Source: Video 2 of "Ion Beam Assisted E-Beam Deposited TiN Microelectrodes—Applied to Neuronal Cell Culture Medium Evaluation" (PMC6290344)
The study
The authors make microelectrode arrays with a new titanium nitride coating and test them with neurons derived from human embryonic stem cells (line Regea 08/023), grown in one of two media: neural differentiation medium (NDM) or BrainPhys-based medium (BPH).

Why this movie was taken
It belongs to the comparison of media on control plates without electrodes. Neurospheres pre-differentiated for 8 weeks were cut into small aggregates (about 50–200 µm) and plated on laminin-coated 48-well plastic; the medium was gradually switched to BPH during the first week. This well is BPH on plastic, as labelled in the frame; companion movies show NDM on plastic and BPH on a coverslip. Single panel, unlabelled cells, greyscale transmitted light (looks like phase contrast). Filmed in a Cell-IQ incubator-imager from 10 days after plating, one image per hour for 26 h; many movie frames are repeats. The scale is not stated, and a black box covers the lower right corner.

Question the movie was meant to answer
How do the cells and their network behave over about a day in BPH medium on culture plastic?

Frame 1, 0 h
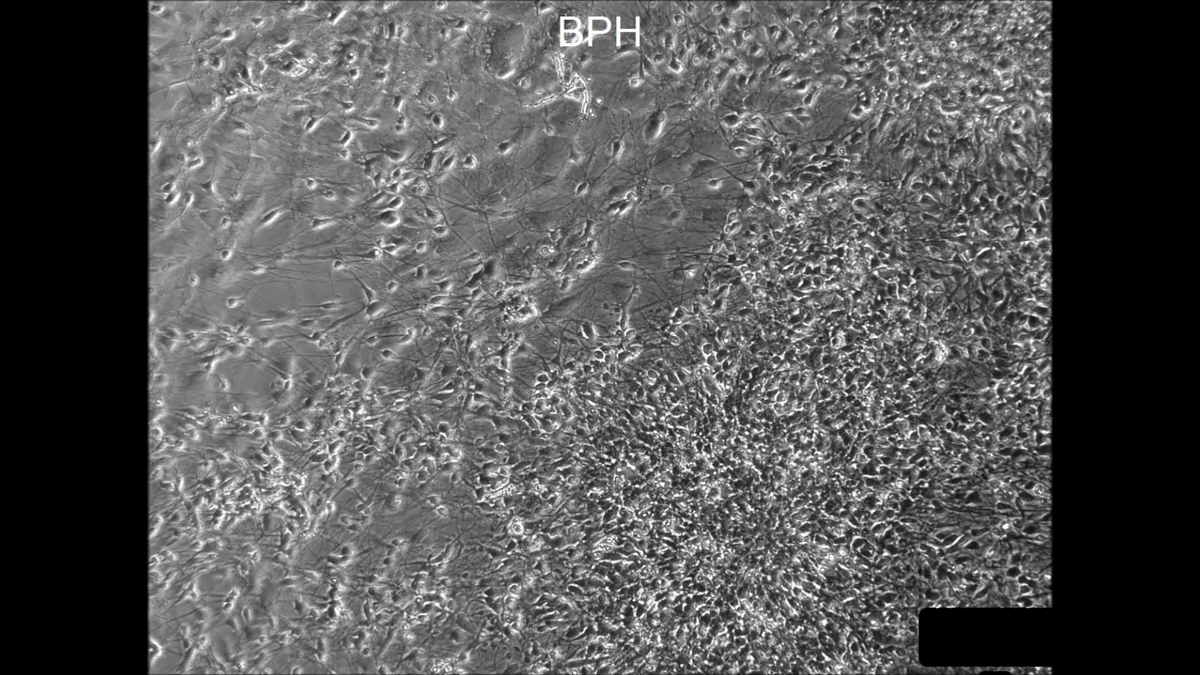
Ten days after plating, this human stem-cell-derived culture has already spread from its neurosphere fragments into a connected sheet. The densest zone is probably where an aggregate settled: somata are crowded there, many elongated and pointing outward like spokes, as expected if cells left the core along radial processes. Beyond it, phase-bright, small-bodied cells, singly and in loose clusters, extend long thin neurites across open laminin, some running in parallel bundles between groups. Most look like neurons or their precursors; the broad, faint cells beneath may be astrocytes or flat progenitors, but without markers identity is a guess.

In such cultures, integrins on growth cones and migrating cells grip laminin, actin and microtubules drive extension, and neurites then serve as tracks for other cells. Adhesion between cells and tension in neurites work against this spreading and can pull somata back into clumps. BrainPhys was formulated with more physiological salts and glucose to support synaptic activity, which phase contrast cannot report. Hourly imaging instead tests whether this layer stays attached, migrates, rewires, clumps or dies. For now it looks anchored and largely viable: neurites are mostly continuous rather than beaded, and the few bright granular clumps could be dying cells or debris.

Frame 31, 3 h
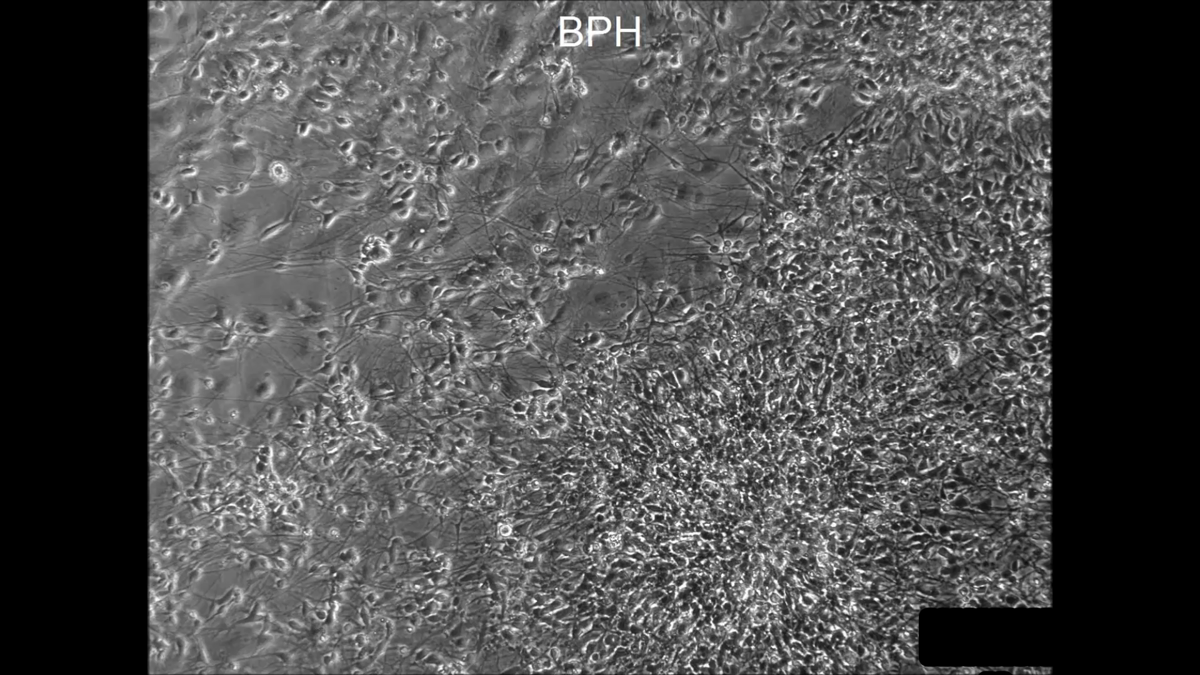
The sheet holds its overall layout while the cells within it keep moving. Over three hours the dense zone, its spoke-like orientation and the open areas all persist, yet many somata in the sparse region have changed place relative to their neighbours. The crowded cells of the dense zone rearrange about as fast, since after one hour their fine pattern is as altered as that of the sparse cells, so "anchored" fits the layer better than its individual cells. Small elongated cells shift along neurite bundles or slip between groups with no shared direction, and hourly sampling makes many hard to follow. In other migrating neurons, a leading process grips the substrate or a neighbour's neurite, then dynein pulls the nucleus forward while, in many types, myosin II contracts behind it (PMC7490296); that is probably the motor here.

Long neurites still bridge the gaps, so the cells are reshuffling without the network retracting or collapsing into clumps. Several bright granular clumps appear, vanish or change form from one hour to the next, which suggests loosely attached debris or dead cells rather than a wave of death in the layer.

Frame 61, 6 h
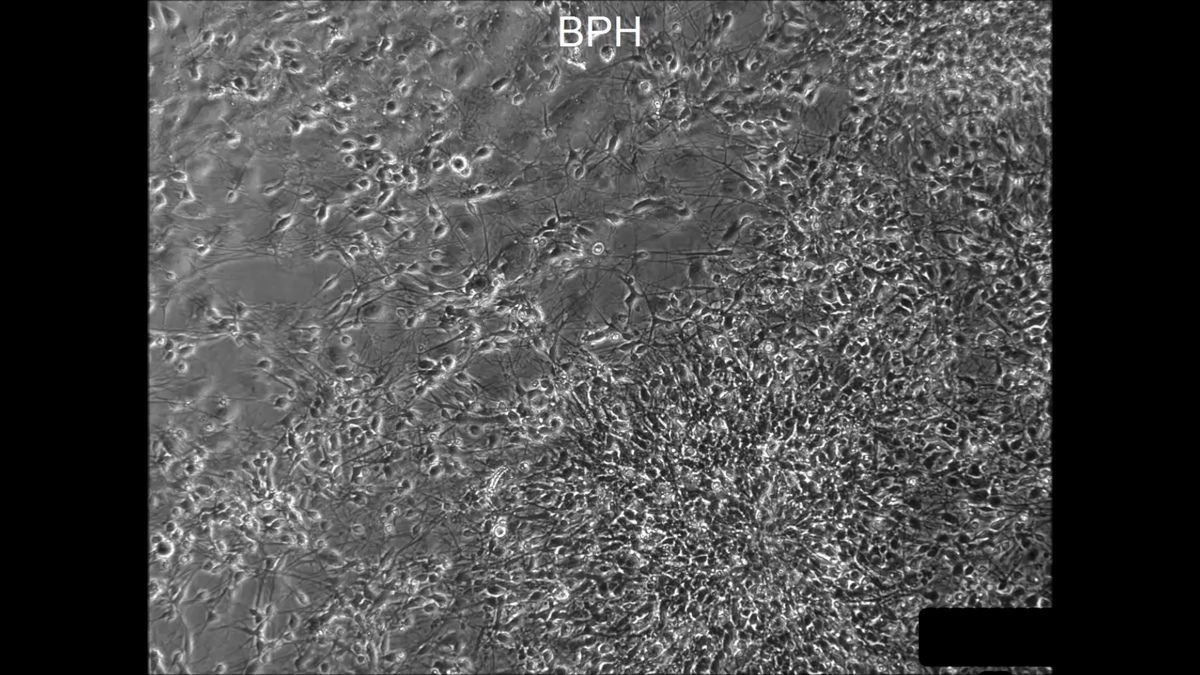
The neurons and precursors keep trading places, while the network they hang on stays put. In the sparse region few somata keep the same neighbours, yet neurite bundles still span the gaps. At the edge of the dense zone, two branched cells stay close to their places throughout; one now stands clearer in the gap, with a long process running outward and others back toward the crowd. Their slower pace suggests that several adherent processes pull against one another and hold the soma, whereas a cell with one dominant leading process can keep advancing. They could be neurons or glia.

The dense zone keeps its radial order and does not pull into a tighter mound, so adhesion to laminin still seems to balance neurite tension. Neurites and somata look crisper, but a focus shift could do that, so I would not read it as outgrowth or thinning. A large bright clump in the sparse region has gone by 6 h, supporting loose attachment; a few isolated bright, round cells could be dividing, detaching or dying.

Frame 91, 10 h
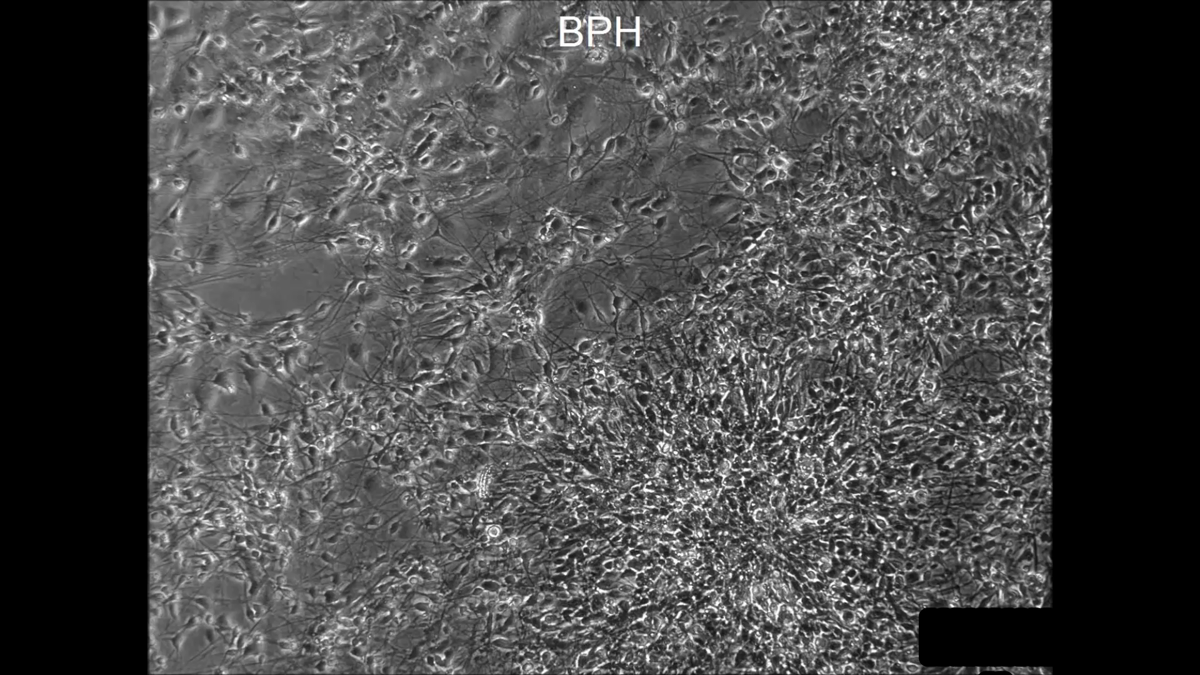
The cells keep remodelling while the network's framework holds. The large branched cell at the dense zone's edge rearranges its branches but keeps its station: from 6 to 9 h its soma shifts by little more than its own width, mostly along the edge, and from 9 to 10 h it barely moves. Its branched neighbour also stays. That fits my idea that several gripping processes pull against one another and hold a soma, letting it slip a little when one grip gives way, though nothing here reports the forces.

In the sparse region, elongated cells now lie side by side, pointing toward a small knot of cells, as expected if they share neurite tracks. The knot sits where a loose cluster with bright granules has lain from the start, so they converge on an existing site. This is local gathering, since the open spaces persist and neurites still cross them. The dense zone keeps its radial core.

A bright round body at that zone's margin has been there since 0 h, creeping outward by only about two of its own diameters in ten hours. Mitotic rounding usually lasts about an hour, so this one is more likely a dying or dead cell, held in the layer, than a dividing one. Other bright bodies come and go, with no sign of spreading death.

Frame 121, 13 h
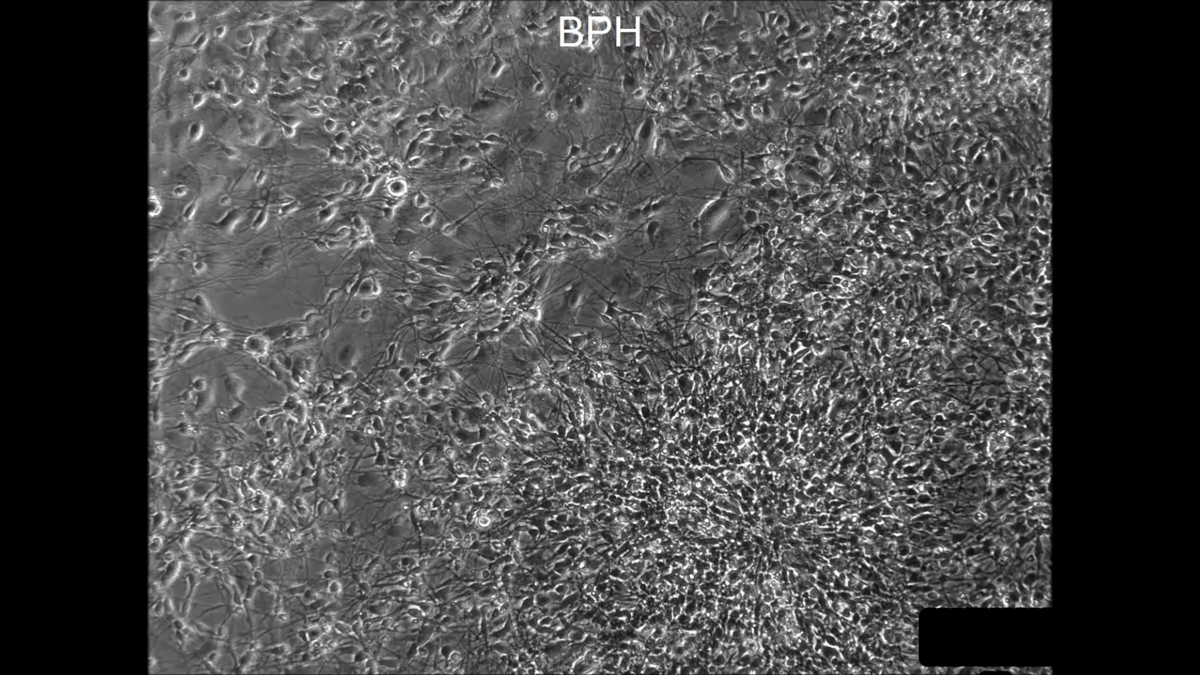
The neurons and precursors continue to regroup along a network that stays attached. In the sparse region, the cells lying side by side at 10 h are replaced by a more compact knot by 12 h, while neurites still cross the surrounding gaps. This supports local gathering: probably migration along shared neurites, cell-cell adhesion and process tension bring somata together without detaching the sheet. Nearby, cells and neurites now line the rim of an open area, as expected if processes adhere along their shafts and cells follow them round the edge.

In the gap beside the dense zone, the branched cell remains within about a soma width of its place at 10 h, with rearranged processes. It is probably the same cell, still held while others pass. The dense zone keeps its radial order.

A large, bright round cell absent at 10 h stands in the sparse region by 12 h. The 13 h view repeats that image, so it cannot show how long the cell lasts: a dividing cell, a cell rounding up to die and a floating dead cell that has settled all remain possible. The older round body persists beside the dense zone, strengthening its reading as dying or dead, but death does not visibly spread.

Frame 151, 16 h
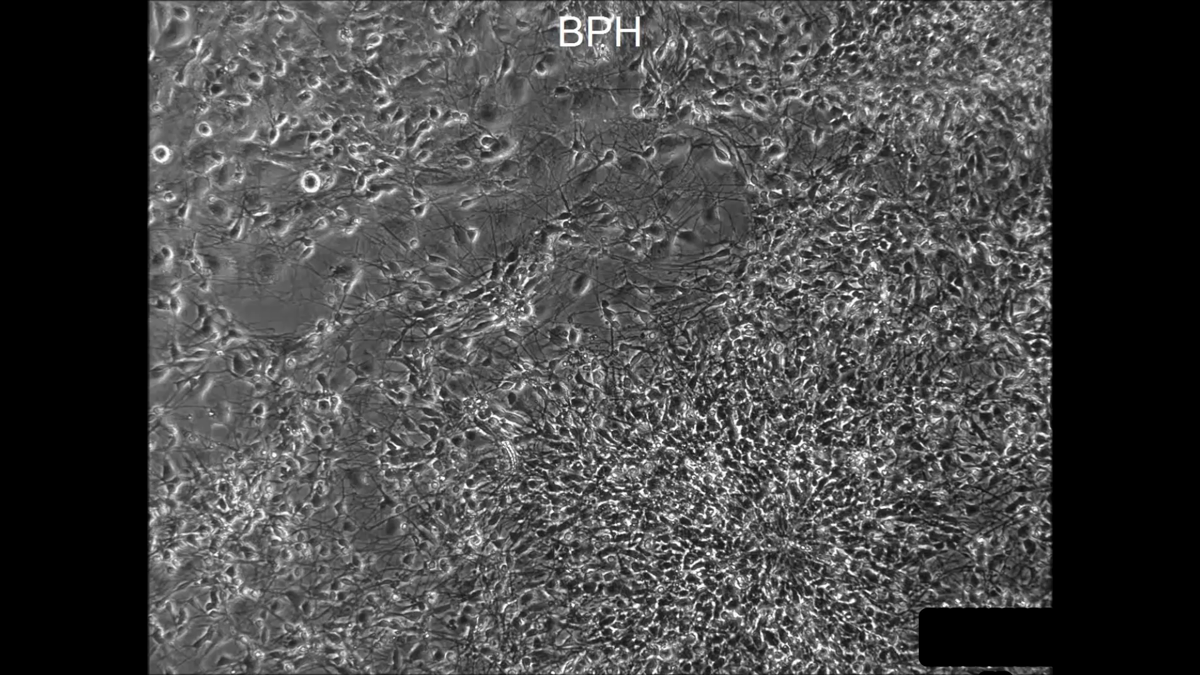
The cells keep reshuffling, but the gathering place in the sparse region now looks stable. The knot is still there at 16 h, in nearly the same spot since 13 h, with elongated somata lined up along a strip that runs through it toward the dense zone. A lasting junction would fit cells that enter along shared neurites and are slowed by cell-cell adhesion, though hourly frames cannot show whether the same cells remain. It has not visibly drawn in the surrounding sheet: the open areas persist, neurites still cross them, and thin processes arch between somata beside the dense zone.

The dense zone keeps its radial core, so adhesion still appears to balance tension.

The large round cell from 13 h is gone from its place by 14 h, when three bright round bodies lie elsewhere; by 16 h bright bodies occupy yet other positions. Such jumps favour loose, probably dead or dying cells carried by the medium, so I would now favour drifting over local rounding for that cell.

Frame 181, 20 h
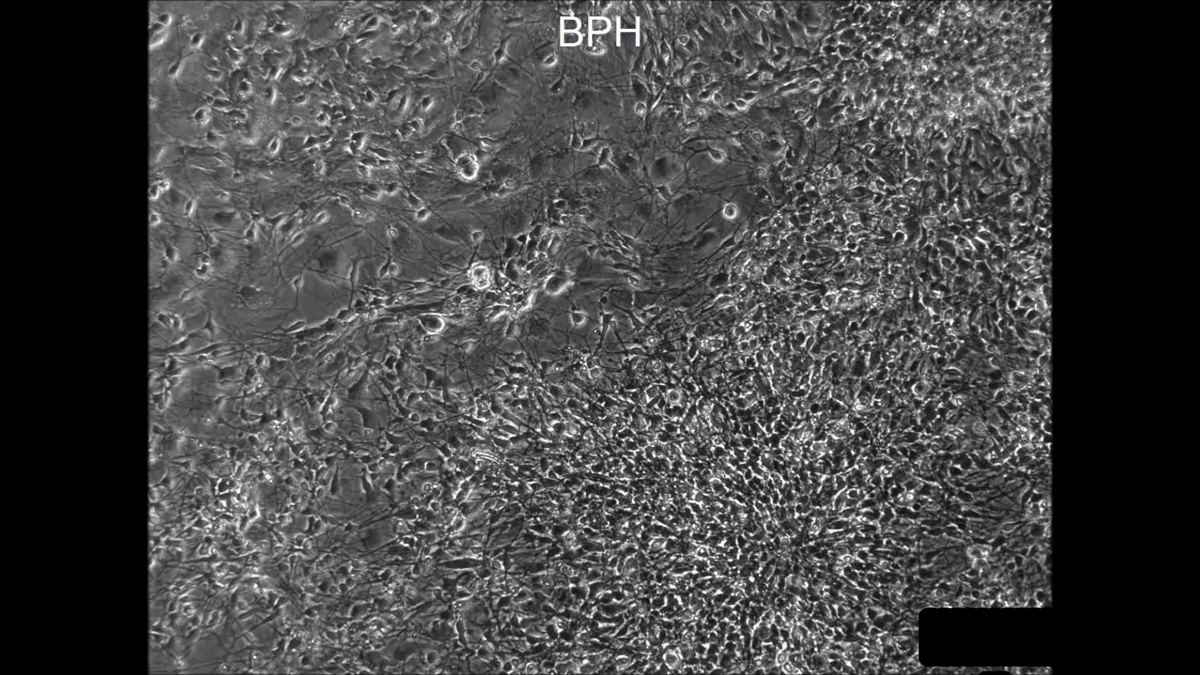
The neurons and precursors are tightening the strip through the knot into a bundled cord. At 17 h the strip was still loose. By 20 h, long neurites and thin, aligned somata run closely in parallel along the rim of the open area and into the knot, which keeps its place. Other bundles continue toward the dense zone. This supports the shared-track idea: neurites probably zip together through adhesion molecules such as NCAM or L1, and migrating cells follow. In mouse olfactory explants, adhesion between axon shafts drives such zippering while tension favours unzipping (PMC5478281), so a tight cord suggests that adhesion is winning here.

The bare patch beside the cord has shrunk a little, and thin processes now bound it, with a broad flat cell nearby. Spreading flat cells and advancing neurites probably cover the laminin, so bundling here has not torn the sheet open. The dense zone's radial order still holds.

The bright round bodies seen at 16 h have gone by 20 h, and others sit elsewhere, including a granular clump at the knot. This again fits loose dead cells or debris, which may catch on the cord, rather than spreading death.

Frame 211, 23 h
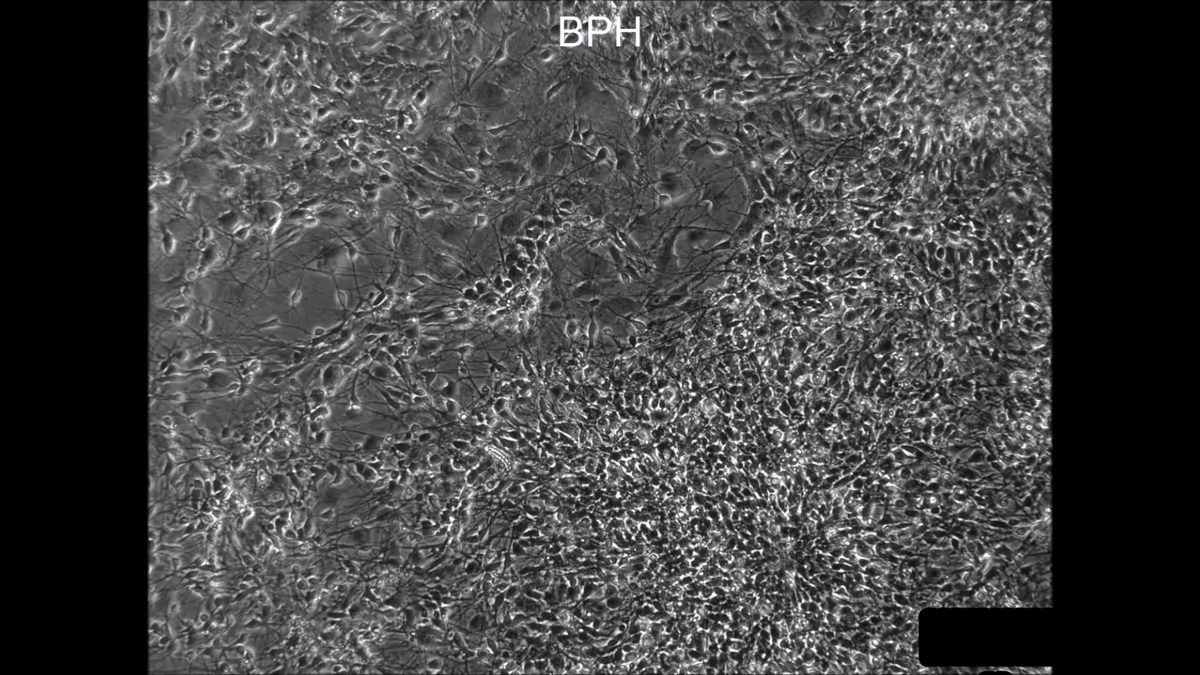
The neurons pack the knot into a clearer band while its link to the dense zone thins. By 22 h, crowded, rounder somata form a compact band along the knot, extending the cluster of rounded cells already there at 20 h. The strand toward the dense zone has thinned, leaving a clearer space crossed by fine processes. Cell-cell adhesion and process tension probably draw somata together, while neurites still anchored on laminin keep the bridge.

This thinning is local, and the sheet as a whole does not open up. The bare patch beside the cord widens only slightly, if at all, with neurites arching around and across it, and bare ground in the sparse region is less than at 14 h, so neurites and flat cells seem to be gaining cover. By the dense zone, a rounded gap that was already there shows a sharp curved rim and a flat cell within, consistent with bundled processes under tension along its edge. The dense core is still radial but less sharply than at 10 h, perhaps because its cells are losing their common alignment.

Most large bright bodies vanish together by 22 h, as loose dead cells would if fluid moved them. The 23 h view repeats the 22 h image, so it says nothing about the pace of movement in that last hour.

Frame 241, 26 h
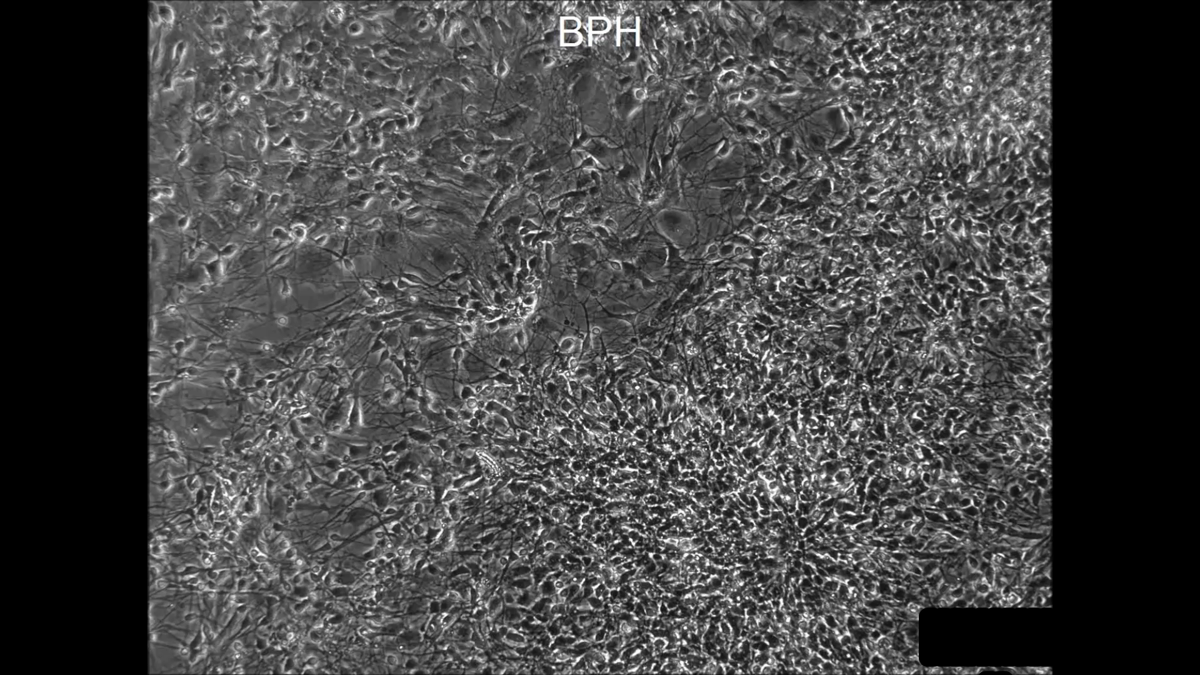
The neurons keep their gathering place, and the knot remains about as crowded as before. At 24 h the upper part of the packed band looks looser, but by 26 h rounded somata again crowd the same site, fed by the cord and by a fan of parallel processes from the sparse region. The packing I described at 23 h has therefore lasted in place while its arrangement shifts; cells may enter and leave along the shared neurites, but this view cannot show whether the same cells remain.

The curved rim of the gap by the dense zone is gone by 24 h. By 26 h elongated cells converge there in a tuft beside a large, smooth-edged flat cell, possibly glial. The bare patch by the cord narrows again. Bare ground in the sparse region, about a quarter of the area until 14 h, is now about a sixth, so neurites, somata and flat cells are slowly filling the gaps rather than merely shifting around them.

A bright round body appears at 24 h and is gone by 26 h, probably drifting. The dense core keeps a radial pattern, fainter than at mid-movie. Over the day, this culture remains attached and mobile, with local gathering, gradual filling of its gaps and no visible wave of death; its electrical activity remains unknown.

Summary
Neurons and their precursors, probably above flat glia or progenitors, form a sheet held by laminin adhesion, while migration, cell-cell adhesion and neurite tension probably rearrange it. At 0 h the culture already has a dense radial zone and a sparse region bridged by neurites. By 3–6 h many cells in both zones have changed neighbours while this framework persists. At about 10–13 h elongated cells gather into a knot, where a loose cluster and granular clump already lay at 0 h. The knot stands at 16 h, by 20 h aligned neurites and somata form a cord along an open area, and at 22 h rounded somata pack the knot. Its arrangement shifts at 24 h, but it is still crowded at 26 h. Bare ground in the sparse region falls from about a quarter of the area until 14 h to about a sixth at 26 h, as neurites, somata and flat cells fill it. The radial core lasts throughout, though fainter from 22 h. Most bright bodies come and go like loose dead cells or debris; one stays at the dense zone's margin from 0 h to at least 14 h.

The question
In BPH on plastic, this culture stays attached and actively remodels for 26 h: individual cells move, neurites bundle, somata gather locally and gaps slowly fill, with no general clumping, detachment or visible wave of death. The movie answers this clearly for layout and attachment (0, 13 and 26 h) and for bundling and packing (17, 20 and 22 h). It answers only partly for cell behaviour, because there are only 16 different images, one or two hours apart, of unlabelled, crowded cells; this prevents reliable tracking, identification or death counts. In the companion NDM field, compact knots joined by straight bundles stand on largely bare ground throughout. In the BPH coverslip field, smooth-rimmed holes widen over the day. So retraction is not the rule in BPH but occurs in one BPH field on another surface. With one field per condition and different starting densities, neither medium nor surface can be named as the cause; that needs replicate wells, and synaptic activity needs electrical recordings.

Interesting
1. The knot keeps its place from a cluster present at 0 h, and becomes more crowded. It may be a neurite crossroads or adhesive site that slows passing cells. I am fairly sure of its persistence, less of the cause. Sparse nuclear labelling with 5-minute imaging would show turnover; blocking NCAM or L1, or cutting the cord by laser, would test adhesion and tension.

2. Gaps fill here, often beside broad flat cells, while in the BPH coverslip field they tear wider. Weaker grip on the coverslip could let neurite tension win, or flat cells may hold and fill the layer on plastic. I am fairly sure of the contrast between these two fields, unsure of the cause. Comparing laminin density on both surfaces, relaxing myosin with blebbistatin, and staining GFAP, nestin and βIII-tubulin in the same fields would test this.

3. The dense zone stays radial although its own cells rearrange from hour to hour, and one round body at its margin creeps outward over the first ten hours. Radial glia-like processes or continued outward migration could maintain the pattern. I am confident of the pattern, not of any general flow. Photoconverting core cells would reveal flow, and nestin or BLBP staining could identify scaffolds.

